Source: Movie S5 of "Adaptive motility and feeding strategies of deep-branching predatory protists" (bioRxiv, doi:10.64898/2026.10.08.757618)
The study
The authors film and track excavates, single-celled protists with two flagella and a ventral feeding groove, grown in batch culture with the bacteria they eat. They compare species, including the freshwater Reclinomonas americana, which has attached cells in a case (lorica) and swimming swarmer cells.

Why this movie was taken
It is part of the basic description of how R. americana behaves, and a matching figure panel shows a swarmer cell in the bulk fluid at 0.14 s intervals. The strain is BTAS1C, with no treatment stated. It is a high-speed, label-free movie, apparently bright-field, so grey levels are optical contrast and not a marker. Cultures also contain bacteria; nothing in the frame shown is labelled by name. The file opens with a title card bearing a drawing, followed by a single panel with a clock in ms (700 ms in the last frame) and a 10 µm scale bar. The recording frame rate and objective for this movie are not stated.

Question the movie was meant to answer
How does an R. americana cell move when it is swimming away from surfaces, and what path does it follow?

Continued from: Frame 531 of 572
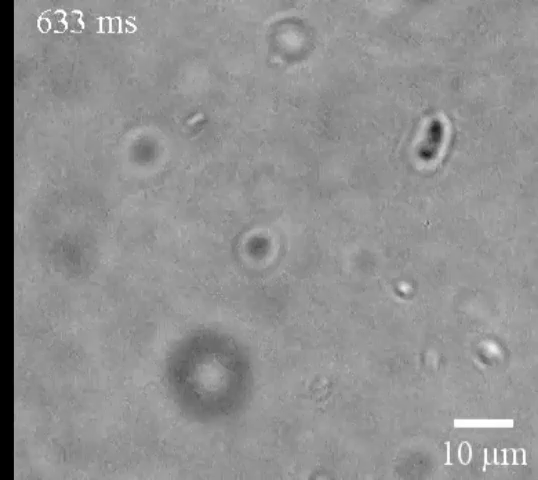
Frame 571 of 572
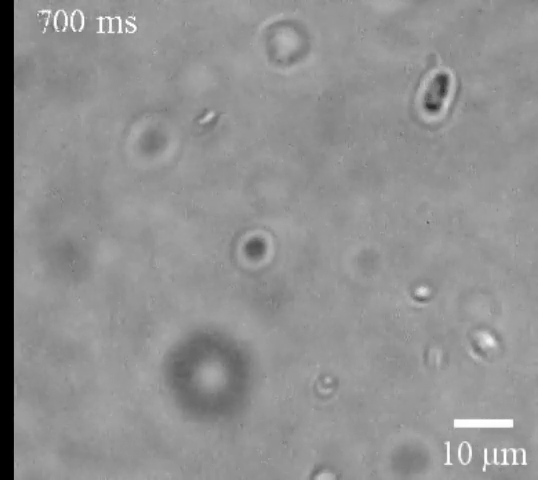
The swarmer ends the recording still swimming with two rhythms, gaining about 8 µm in 67 ms (near 125 µm/s). Its axis is flat at 647, 667 and 689 ms and steep near 656, 678 and 700 ms, about 21 ms per rock. Its advance stalls near 645, 660, 675 and 688 ms, about 15 ms apart, so only some surges coincide with a swing to steep. Neighbours shift in different directions, so no common flow explains the advance.

A dark process, probably the anterior flagellum, appears ahead near 650, 670 and 692 ms, each time as the axis leaves its flat position, and it persists into the steep phase at 655 and 700 ms. It thus keeps time with the rocking. The faster surges more likely come from a second source, probably the posterior flagellum, which is not resolved here.

The contour opens briefly along its usual flank at 645 ms, again without a net roll. Over 700 ms the cell has followed a zigzag course that bends by about 40° or more in alternate directions, at roughly 95 µm/s along the path. Such swings fit a helix seen from the side, but no complete turn is demonstrated.

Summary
A *Reclinomonas* swarmer, free of lorica and stalk, swims through 700 ms without a sustained stop, at about 95 µm/s along its path (net about 57 µm from 28 to 700 ms, or 85 µm/s). Without inertia, each change in flagellar force shows at once in the body, and two rhythms show throughout. The body rocks by 10-20° about every 20 ms (near 49 Hz), while its forward surges, often separated by stalls or slips, come about every 15 ms (near 67 Hz). A thin process recurs at the leading end in step with the rocking (200, 222, 243, 264, 285, 306 ms, and again 650, 670, 692 ms). It is probably the anterior flagellum, since in jakobids both flagella insert at the anterior end and one is directed back along the groove [PMC4772810]. The faster signal is strongest over the rear half of the body, so it probably comes from the posterior flagellum, which is never clearly resolved.

Between 310 and 410 ms the cell passes a probable bacterium and leaves it behind, with no uptake seen. That bacterium kept one general heading before, during and after the encounter, so it was probably swimming.

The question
Largely answered in the plane of view. The swarmer swims persistently with one end leading, rocking and surging along a zigzag course. Its heading turns about 40° one way over the first 200 ms (frames 151-271), about 40° back between 260 and 350 ms (305-353), then about 60° the first way again between 470 and 600 ms (435-515). A sideways drift of 3-6 µm shared by several neighbours from about 516 to 633 ms explains part of the last turn; it has largely ceased by the final interval. Frames 185, 211, 475 and 515 cover the rocking and surging. A notch lies on one flank near 120 ms, on the other at 310-400 ms, and the C-shaped contour opens back on the first side after 470 ms, while image contrast also shifts with depth. Together these suggest a partial or complete body roll and a helix with a period near 350-400 ms, but the contour then holds one side to the end, and a helical turn is not proved. One cell in one focal plane cannot give depth or typical behaviour. Distance from surfaces is not measured.

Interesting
1. The swarmer's two rhythms probably report its two flagella beating independently, the anterior one rocking the body and the posterior one driving many of the surges. I am confident of the rhythms, since the recording takes about 12 frames per rock and neighbours lack comparable oscillations, and moderately confident of the assignment. In the companion movie of attached cells, one cell likewise shows about 50 Hz around the body and about 41 Hz in the groove, so the groove flagellum might speed up in swimmers. Tracing both flagella in swimming and attached cells would test this.

2. The swarmer passed a probable bacterium within about a body length without visible uptake. Fast swimming might favour dispersal over feeding, or prey may simply have missed the groove. Confidence is low: one encounter, possibly at different depths. Counting uptake of fluorescent bacteria by swarmers and attached cells would test it.

3. That bacterium moved nearly 5 µm against its neighbours' drift between 516 and 700 ms, on roughly the heading it had before the encounter. It is probably motile, which could affect encounter and escape. Confidence is moderate. Comparing motile and non-motile bacteria near swarmers, with beads as flow controls, would separate swimming from currents.

